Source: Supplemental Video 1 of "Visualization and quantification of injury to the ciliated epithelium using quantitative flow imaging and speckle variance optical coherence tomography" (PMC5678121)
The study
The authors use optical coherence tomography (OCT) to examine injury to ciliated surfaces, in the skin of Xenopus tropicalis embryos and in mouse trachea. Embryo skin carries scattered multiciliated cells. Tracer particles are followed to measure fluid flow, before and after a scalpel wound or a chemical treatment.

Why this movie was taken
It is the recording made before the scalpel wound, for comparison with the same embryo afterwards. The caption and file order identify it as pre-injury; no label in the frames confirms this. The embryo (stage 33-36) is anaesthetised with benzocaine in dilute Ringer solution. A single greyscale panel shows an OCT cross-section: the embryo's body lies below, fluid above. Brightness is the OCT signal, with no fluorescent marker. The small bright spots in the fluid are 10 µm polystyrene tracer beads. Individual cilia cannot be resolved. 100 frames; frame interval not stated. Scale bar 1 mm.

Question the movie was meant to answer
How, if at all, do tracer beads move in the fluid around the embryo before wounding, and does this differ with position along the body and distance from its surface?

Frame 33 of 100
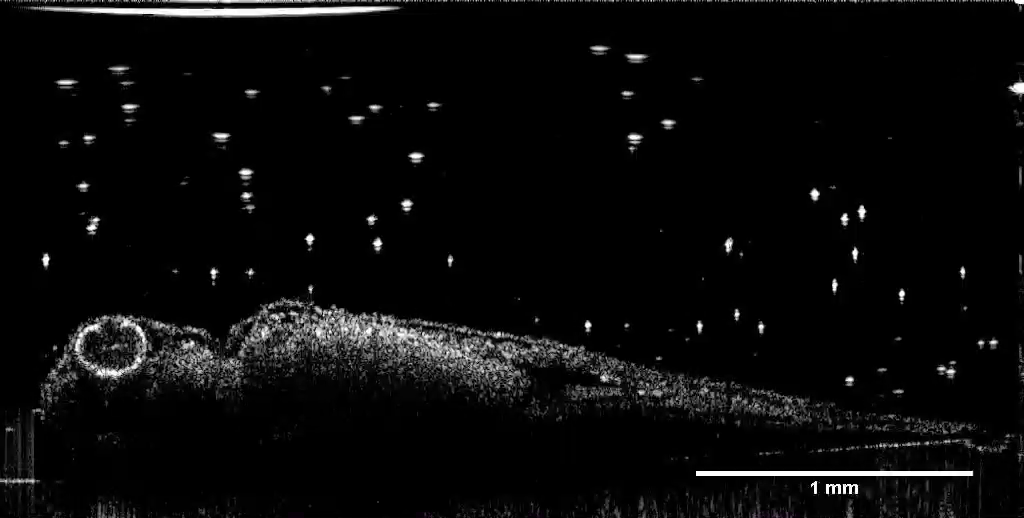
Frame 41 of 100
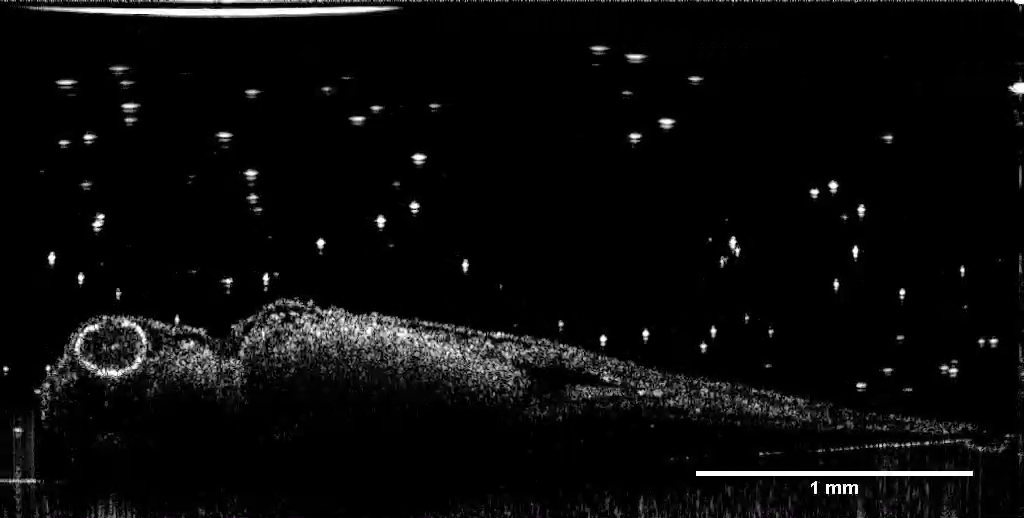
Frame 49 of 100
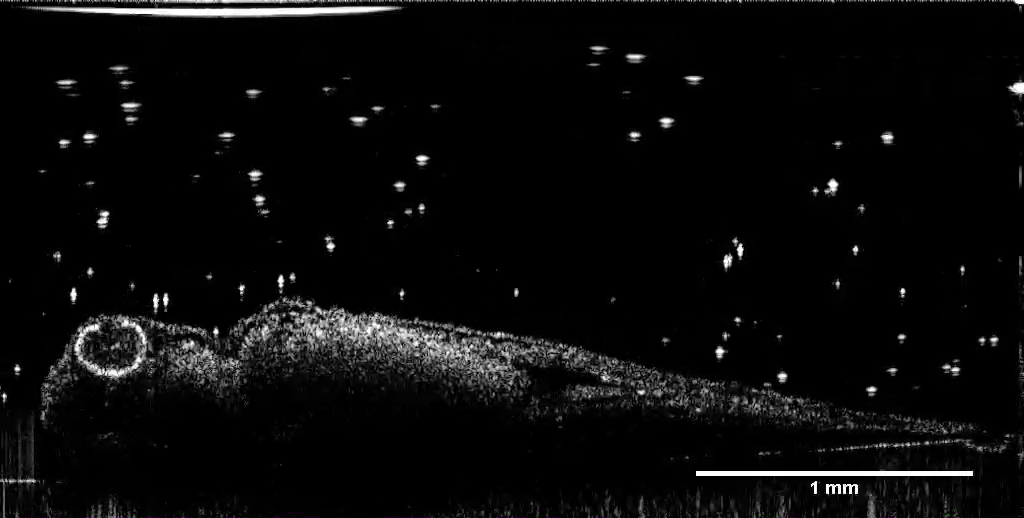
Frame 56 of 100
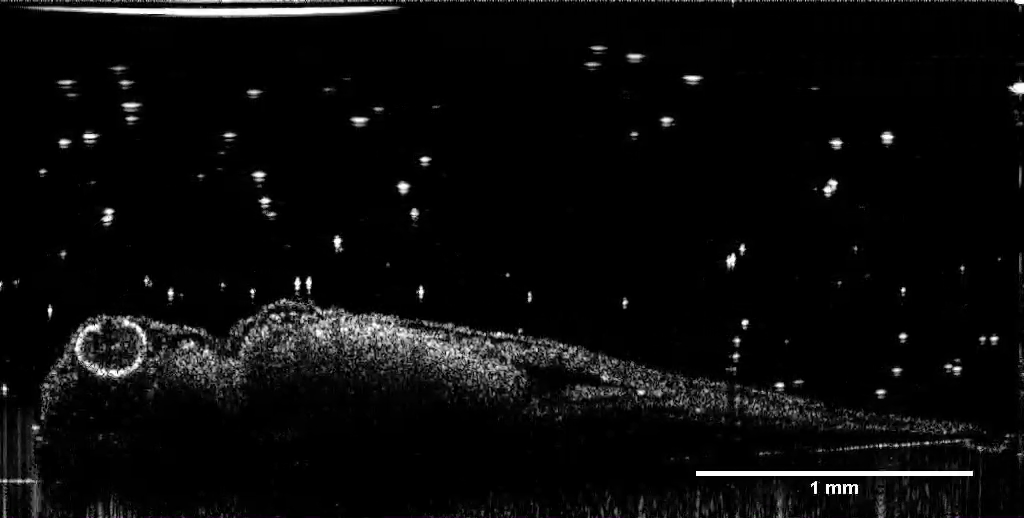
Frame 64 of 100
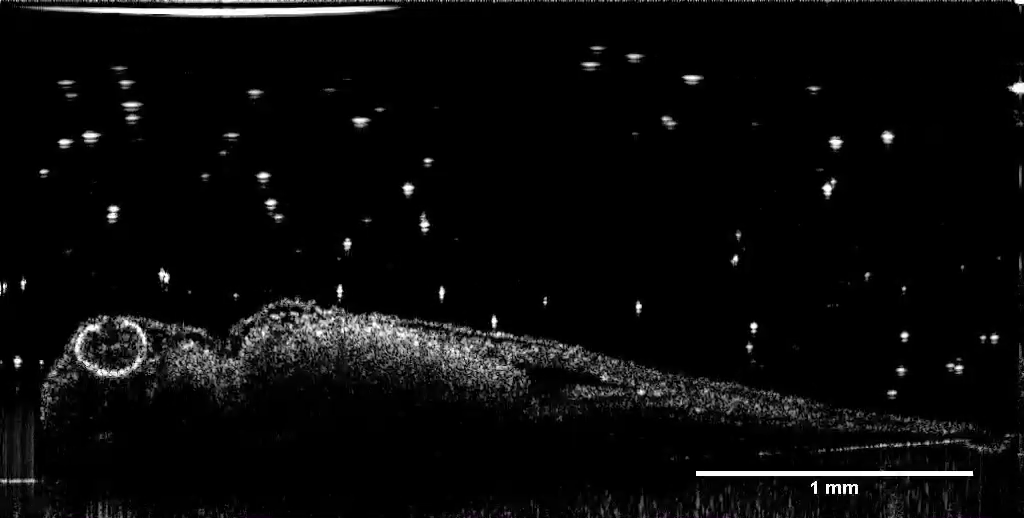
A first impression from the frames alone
Tail skin may pump almost as fast as trunk skin, with only the reach of the flow shortened. The notes leave open whether the tail carries less fluid because it is narrow or because its cilia are fewer. The notes' own measurements, put side by side, favour geometry. Within about 40 µm of the skin, tail beads move about 11 µm per interval (frame 94), against 12-13 for beads grazing the trunk (77, 100). Farther out the two regions separate: at about 230 µm, fluid moves roughly 6 per interval over the trunk (70) but under 4 over the anterior tail (56), and near the tip motion has nearly gone by 175-300 µm (64). In slow viscous flow, a narrow driven strip drags fluid over a shorter distance than a wide one. The inference is that ciliary drive per unit of skin is similar and body width sets the reach. Few near-skin tail beads were measured, at slightly different heights, and some were first driven by the trunk.

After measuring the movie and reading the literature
One tail pumps slower; narrowness explains only part
In one intact frog embryo, beads right next to the tail skin moved at about two thirds of the speed of beads next to the trunk, while fluid a quarter of a millimetre above the tail tip was nearly still; a second embryo did not show the slower tail, and why the flow reaches less far over this tail was not tested.

Frog embryo skin carries scattered multiciliated cells that sweep water from head to tail. The first reader proposed that tail skin drives water almost as fast as trunk skin, and that the flow reaches less far only because the tail is narrow.

What could not be tested comes first. I could not count ciliated cells per true skin area, compare decay length with measured width, or change the tail's posture. Only one intact embryo gave enough beads, so causes below are inferred.

What is seen. After correcting six doubled time steps, the reader's single values reproduce, including the 11 µm tail bead at frames 91-96. With more tracks, speed within 7-50 µm of the skin is 12.1 µm per interval over the trunk (20 tracks) and 8.2 over the tail (18), a ratio of 0.68 (0.59-0.88). Extrapolation to the skin is looser: tail and anterior trunk overlap. At 180-260 µm the trunk gives about 6, the front of the tail about 4, the tip region about 1. So in this embryo inner flow falls by about a third and outer flow near the tip by over 80%.

What speaks against generality. In the second intact embryo the mid-tail bead moves faster than trunk beads, and the mid-tail keeps its reach; only its tip is weaker. Fig. 3c agrees. The slow tail is thus 1 of 2 embryos.

Are the tail's cilia weaker? Flickering tufts thin out along the skin line, and Fig. 2e and movie 3 of the same embryo look sparser behind. But the optical signal also dims, normalised flicker falls only mildly, and spot counts per area hardly fall. This is suggestive.

Does width set reach? A rough slip-patch model fits the front of the tail but predicts more flow over the tip than seen. After the trunk wound the same tail has more flow at 260-360 µm but less at 50-120 µm, with few tracks and possible drift, so this does not decide it. Deciliated skin moves nothing, as it should.

Known physics covers most of this. PMC7616087 separates slip from reach on Xenopus skin, and its equation gives slip of about 0.65 for half the coverage (my calculation), compatible with 0.68 but untested here. The source paper plots the map in Fig. 2c without regional analysis. What remains is a regional comparison in one embryo. A proper test needs several embryos, midline sections, fixed posture and counted cells.

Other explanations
1. The reader's pure geometry (equal drive per skin area, width alone sets reach), about 20%. For: skin-extrapolated CIs overlap; anterior-tail drop fits the width model; the second embryo's tail is at least as fast near the skin. Against: matched-height ratio 0.68; tuft decline; tip drop larger than modelled; the second embryo's mid-tail keeps its reach (one embryo). The wounded movie of the same tail gives 1.4 (3 tracks) at 260-360 µm where the main gives 0.1 (3), but it is slower at 50-120 µm (4.2 and 2.8 vs 6.5 and 4.8), so bulk drift, other posture or another section could explain it; weak evidence. Decay length against width was not tested.
2. Weaker cilia alone, about 10%. Against: inner flow falls about 30%, outer over 80%; scaling slip alone would lower both equally.
3. Tail beads carried by trunk-driven flow, about 5%. For: 77% of near-skin tail segments (n=44) move towards the skin. Against: tail near-skin flow persists at 9.0 (1 track) after the trunk wound.
4. Measurement bias, about 15%: section off the tail midline, uncertain contour on the dim tail (1-3 px), few independent tracks, residual flicker or dropped frames (none detected in the wounded movie, where few beads allow detection).

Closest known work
Nearest: PMC7616087 (opened), Xenopus laevis stage 28 skin. Same: velocity against height above multiciliated skin; u = U G(z/Lambda), slip and reach separate, Lambda (fitted 308 ± 30 µm) standing for finite embryo or patch size; Eq. 3 makes slip rise less than proportionally with coverage (lambda 8.6 ± 2.5). Differs: one ventral region, no trunk-tail comparison. What is left as new: only a regional comparison in one intact embryo.
PMC12779159 (opened): simulated ciliary density and transport; no body-width or tail result.
PMC5678121 (source, opened): maps the flow, no regional analysis.
PMC7731788 and PMC6470164 (abstract openings only): OCT flow in Xenopus brain ventricles, not skin.
Ten searches (38 are those cited) found no trunk-tail skin-flow comparison in open PMC; paywalled papers were not searched.

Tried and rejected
Automatic skin contour failed on the dim tail; hand-anchored contour used. First tracker linked few fast grazing trunk beads; replaced by skin-straightened tracking. Spot counting in movie 3 failed once, then proved resolution-limited and did not show a clear fall in spots per area. The claim that the wounded movie disproves width control was dropped: 1-3 tracks per bin and possible bulk drift. The flat-wall model ignores body curvature, dish and upper boundary. Figure pixels could not be counted.

